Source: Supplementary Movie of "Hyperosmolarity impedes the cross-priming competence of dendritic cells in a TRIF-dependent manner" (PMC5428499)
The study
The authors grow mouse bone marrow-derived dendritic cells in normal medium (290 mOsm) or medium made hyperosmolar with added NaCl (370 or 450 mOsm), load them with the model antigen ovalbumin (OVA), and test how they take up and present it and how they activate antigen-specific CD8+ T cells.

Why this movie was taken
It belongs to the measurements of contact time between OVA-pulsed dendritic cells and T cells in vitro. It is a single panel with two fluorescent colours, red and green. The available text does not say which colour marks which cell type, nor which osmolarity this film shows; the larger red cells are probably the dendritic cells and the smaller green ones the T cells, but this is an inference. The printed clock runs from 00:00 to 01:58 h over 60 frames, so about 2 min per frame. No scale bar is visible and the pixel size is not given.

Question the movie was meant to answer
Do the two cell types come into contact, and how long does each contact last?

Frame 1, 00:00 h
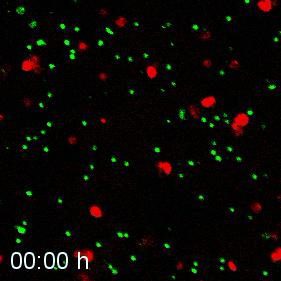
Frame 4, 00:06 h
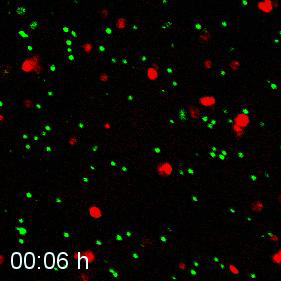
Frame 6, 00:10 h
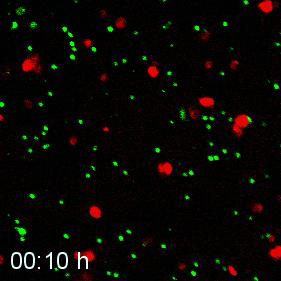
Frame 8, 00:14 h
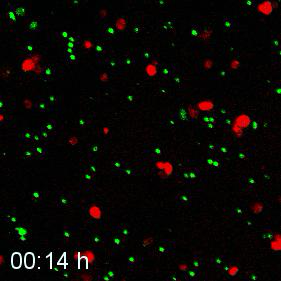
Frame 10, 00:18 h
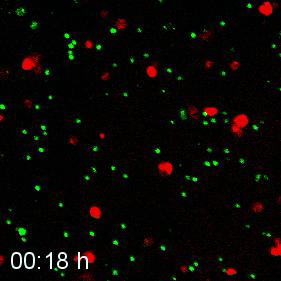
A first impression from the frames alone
A mobile dendritic cell circles and recrosses one immobile, speckled T cell that had another dendritic neighbour before it. Seen: a dim dendritic cell lies beside this irregular T cell early on. A bright dendritic cell reaches it by about 00:20–00:22, swings around several of its sides with mixed signal at the overlap, leaves at about 01:46–01:50, and a similar cell is beside it again at 01:58. The T cell moves little throughout and looked fragmented from the start. Inference: the interaction may be inspection of a damaged or dying T cell rather than antigen presentation, with the dendritic cell held by attractive cues or by adhesion to exposed lipids. Nibbling of membrane or failed clearance is possible. Dendritic cells are known to take up dying cells. Chance roaming over a fixed object is the main alternative.

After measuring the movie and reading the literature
Roaming dendritic cell stays beside one T cell
In one of one such encounters in this film, a roaming dendritic cell stays in contact with a single, barely moving T cell for about 80 minutes, seems to nudge it a few pixels, leaves, and is probably the cell close to it again in the last frame; whether the T cell is dying cannot be told.

Two tests that the reader's idea needs cannot be run: the film has no death marker and no z-stack. There is also no second movie, and within this one only a single mobile dendritic cell meets a static T cell (1 of 1). The supplement settles the colours: green are OT-I T cells, red are OVA-loaded dendritic cells, on ICAM-1.

What is seen is a long contact. A green cell lies near the right edge with a dim red body beside it. A bright dendritic cell arrives at about 00:20. After I excluded red bleed-through, it touches the green cell for 40 frames in a row, about 80 minutes. It leaves from 01:48 and is 23 px away by 01:56. In the last frame a similar red cell is 4 px away, near but not touching, after a 33-px move that leaves its identity probable rather than certain.

Several parts of the observation need narrowing. The dendritic cell does not really circle: it sits to the right in 34 of 44 contact frames. The T cell's speckle is ordinary, since 10 of 10 comparable static green objects have similar texture, although it is dimmer. The dim neighbour merges with the bright cell early on and its site is later empty. A long contact that I first reported for another dendritic cell was mostly bleed-through and is withdrawn.

The T cell is not entirely passive background. Between uncovered frames before and after contact it shifts 5 px, while the field moves at most 0.3 px around the main shift. In 6 of 6 large dendritic-cell steps during contact it moves partly the same way; in the two steps at departure it does not. Overall co-movement is modest (p=0.023 or 0.047) and weaker before the large steps (0.031 or 0.156). A random walk reflecting at the frame edge rarely stays so close (P=0.005-0.007), but the event was chosen for being long. Physical attachment is the best account, at about 60%; chance, a substrate tether and overlay share the rest.

Whether the T cell is dying stays open. Nibbling gains no support: the dendritic cell's green stays within the range of other dendritic cells, and the T cell loses 12% of its signal, less than 9 of 10 static comparators. Dendritic cells can take up live as well as killed cells of another type, so contact alone says nothing about death.

The source paper plots only mean contact times of 20-26 minutes. Contacts filling a 40-minute film are already reported in vitro. What is left is one measured case of a long contact in which the dendritic cell is the mover.

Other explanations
Why the DC stays: 
1) Chance roaming near a static object, about 17%. Against: walk P=0.005-0.007, post hoc and with steps treated as independent. 
2) DC held to its own substrate spot beside the T cell, about 15%. For: it returns to x272-275 repeatedly. Against: smaller spread about the T cell than about a fixed point, though drag and bleed contribute. 
3) Overlay of separate planes, about 8%. Against: net T displacement. The T cell's own slow creep could explain part of it. 
State of the partner, a separate question, undecided: 
A) Dying T cell under inspection. For: no migration, dimmer than other static cells. Against: texture ordinary; no death marker. The nibbling and clearance parts are not supported: DC-core green about 5.2 before and 6.1 after, inside the other DCs' 4.6-10.1; T green sum falls 12%, less than 9 of 10 comparable static objects (range 0-73%). Small bites cannot be excluded. 
B) Live OT-I cell in antigen-driven contact. For: the assay is built for it. Against: about 80 min exceeds group means of 20-26 min; the spread of single contacts is not shown. 
C) The draw was the dim red body that joined the DC; open.

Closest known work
Nearest: PMC4855688 (opened, passages): in vitro T-DC time lapse; most contacts brief, some as long as the whole 40-min film; T cells caught passively in DC clusters excluded. Same: long T-DC contact in vitro. Differs: CD4 alloreactive T cells. LEFT AS NEW: one pair with an about 80-min contact in which the DC, not the T cell, is the mover and the T cell is displaced a few pixels; a case, not a principle. 
PMC5428499 (source, passages, supplement and figures): mean durations only. 
PMC3243708 (opened, passages): DCs internalise both live and UV-killed neutrophils, so DC contact with a cell does not show that it is dead; differs in neutrophil targets, fixed 4-h co-culture images and real internalisation. 
PMC10820749 (opened, passages): Mueller glia and microglia contact, exchange and 'wrestle' for dying cells; differs in phagocyte, a death marker and clearance. 
PMC4491822 and PMC6682365 (not opened, abstracts only): antigen capture slows DC migration; ICAM-1-dependent stable DC-T conjugates. These are leads only.

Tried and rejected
Withdrawn from the first version: a 66-min comparison contact (bleed spots in or at the DC); a single clean 5-px jump at frame 44 (gated trace shows drift and then a larger shift); 'speckled' as a sign of damage (texture ordinary). Other-DC contact runs in a check use the ungated measure and are not relied on. Frame splice or reordering: rejected. Stage drift as cause of the shift: rejected. Full circling: not supported. Label transfer or net label loss: no evident effect. Walk null repeated with edge reflection: P rose from 0.001 to 0.005-0.007. First tracker failed at the edge, replaced. Literature searches gave no exact match. Cannot be run here: death marker, z-stack, bead or live-cell control, second movie.

